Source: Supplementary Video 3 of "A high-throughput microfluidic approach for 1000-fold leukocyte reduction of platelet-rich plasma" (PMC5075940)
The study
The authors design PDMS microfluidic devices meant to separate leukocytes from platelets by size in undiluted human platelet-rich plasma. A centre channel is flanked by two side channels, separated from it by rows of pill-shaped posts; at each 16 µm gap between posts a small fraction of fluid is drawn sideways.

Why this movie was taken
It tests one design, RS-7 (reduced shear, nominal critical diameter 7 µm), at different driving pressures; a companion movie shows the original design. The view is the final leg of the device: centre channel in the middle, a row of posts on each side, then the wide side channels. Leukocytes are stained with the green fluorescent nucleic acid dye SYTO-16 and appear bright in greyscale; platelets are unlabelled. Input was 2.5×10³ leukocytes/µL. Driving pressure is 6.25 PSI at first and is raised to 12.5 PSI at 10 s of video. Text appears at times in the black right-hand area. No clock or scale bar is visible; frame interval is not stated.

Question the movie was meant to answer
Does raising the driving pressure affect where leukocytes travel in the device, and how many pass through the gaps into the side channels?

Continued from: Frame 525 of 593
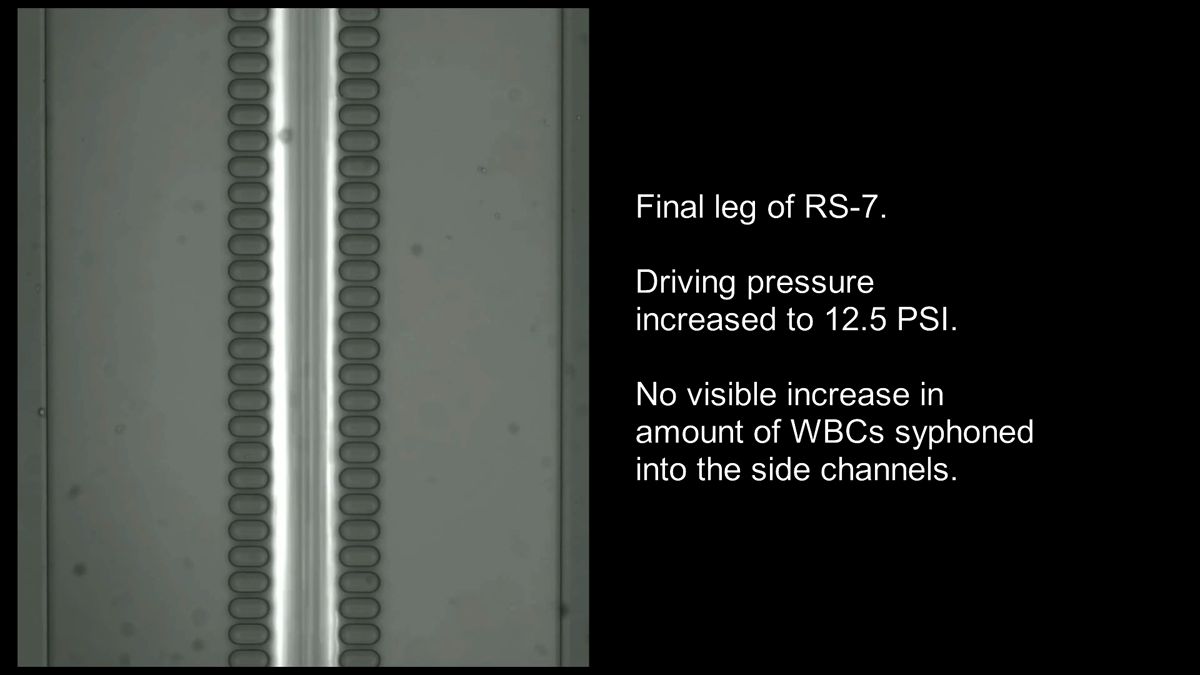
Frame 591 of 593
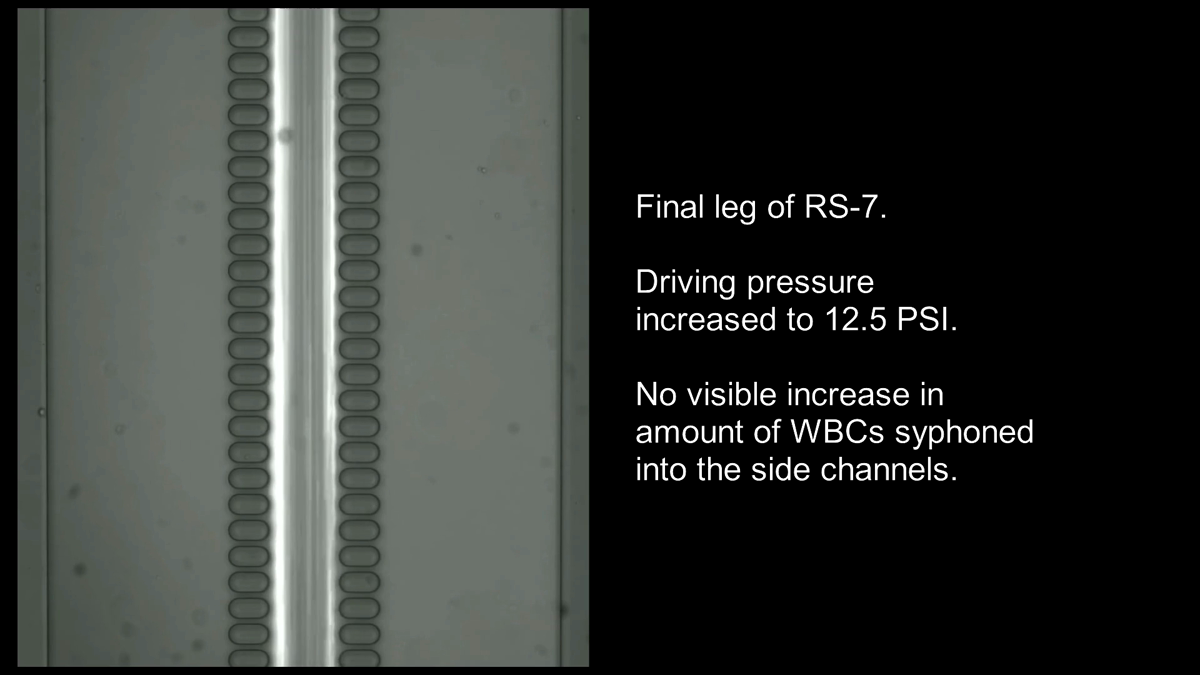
The leukocytes are still mostly retained as the movie ends, with no lasting change in their main paths at 12.5 PSI. Their uneven supply persists: one post row keeps the heavier band, while the thinner band briefly fills out around frame 569. A small leak also persists: faint, long streaks of probable leukocytes run in the side channels around frames 532, 535, 540, 558 to 559 and 563. In the clearest, one cell advances about 14 posts per frame, roughly twice the pace of the escapees at low pressure. None is seen crossing a gap here, so they probably left the centre channel upstream.

Over the whole movie, raising the pressure speeds the leukocytes without visibly rerouting the bulk of them. The main and sideways flows probably rose nearly in proportion, with the small PDMS shift and any cell deformation too slight to release many cells. Faint escapees were noticed more often after the rise, but more cells pass per second at higher flow and these traces lie near the limit of detection, so a modest change in the escaping fraction cannot be judged. The movie cannot show platelet recovery or whether the faster flow activated platelets or damaged leukocytes.

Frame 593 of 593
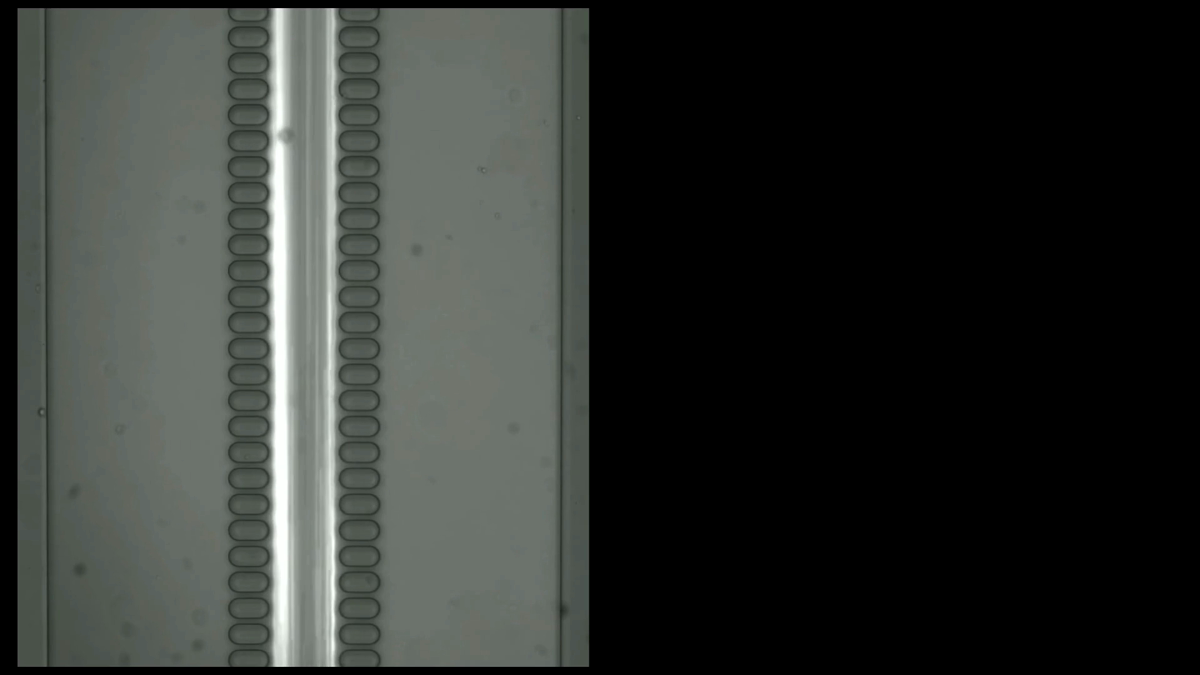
The leukocytes show no visible change in the last two frames: they remain in the centre channel at 12.5 PSI, and only the caption has gone. One post row still carries the heavier band, the thinner band still ripples beside the gaps opposite, and no new track appears in either side channel. The slight differences in the inner streaks are no larger than usual between exposures, as expected when new cells replace those passing through.

So short an interval adds no separate test of retention, but the movie ends with the high-pressure pattern intact. That still favours main and sideways flows rising nearly together, with too little channel or cell deformation to let many leukocytes follow the withdrawn fluid. Because rare cells did pass along the side channels in earlier frames, the ending supports the absence of a large loss, not complete retention.

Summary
In this device, leukocytes are retained because of their size, although the 16 µm gaps are wider than most of them. Each gap withdraws a thin layer of fluid. Platelets can probably leave within it, while a leukocyte's centre lies outside it and the next post deflects the cell back.

At 6.25 PSI (frames 1 to about 300, roughly 0–10 s if video time is about 30 frames/s), SYTO-16-stained leukocytes ran in two dense bands along the posts, rippling at successive gaps. Retention was not perfect: stained cells, probably leukocytes that escaped upstream, ran along one side channel at frames 161–164, 201–205 and, most brightly, 237–241.

The caption announced 12.5 PSI by frame 303. Between about frames 315 and 335, separate streaks merged into smooth bands as the cells sped up roughly twofold, and the posts and walls shifted slightly. Both bands thickened after about frame 380; one then thinned. The cells kept the same main paths to frame 593 (about 20 s), without build-up on the posts, while faint streaks continued in the side channels. Platelet exit was never visible.

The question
Raising the pressure did not visibly reroute the main leukocyte stream. Frames 1, 223 and 303 give the baseline; frames 451 and 593 show the same post-hugging bands at higher speed. Frame 303 comes too early to count as a high-pressure test.

The answer about escape is partial. A few stained cells occupied the side channels at both pressures. Before the rise about three to six tracks could be made out; afterwards about 14 to 18, but fainter and lasting one or two frames (for example 414, 511, 535 and 559). Doubled flow alone should bring more cells per second, and these traces lie near the limit of detection, so they do not prove that a larger fraction escaped. A similar count in the companion OR-7 movie does not reproduce its reported increase, so it is not reliable enough to compare pressures. The movie rules against large leakage, in line with the caption, but not against a modest increase. Outlet counts at both pressures would settle it.

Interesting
1. Slow stained objects crept past successive gaps without escaping: frames 1–46 on one row, 52–103 on the other, and 228–304 on the first, at about a fifth to half a post per frame. They could be leukocytes rolling or briefly adhering to protein-coated PDMS, or cells slowed near the wall. I am confident each is one object, but unsure of the cause. High-speed imaging with integrin blockers or passivated PDMS would test adhesion.

2. The heavier leukocyte band drifted slowly from one post row to the other and, after about frame 450, back (frames 1, 223 and 593). This could reflect uneven delivery of cells or leukocyte–platelet aggregates, or slow changes in flow balance. The drift is clear; its cause is a guess. Imaging upstream with CD45 and CD41 labels, while recording side-channel flows, would separate these.

3. The rare escapees are unexplained. They may be small lymphocytes near the 7 µm critical size, softer cells, or cells released where PDMS bulging changes the flow drawn off; bulging lowered leukocyte removal in a related device at higher flow (PMC9376077). My confidence is low, because cell type and exit point are unseen. Label lymphocytes, count them at each outlet, and compare PDMS with a rigid device.

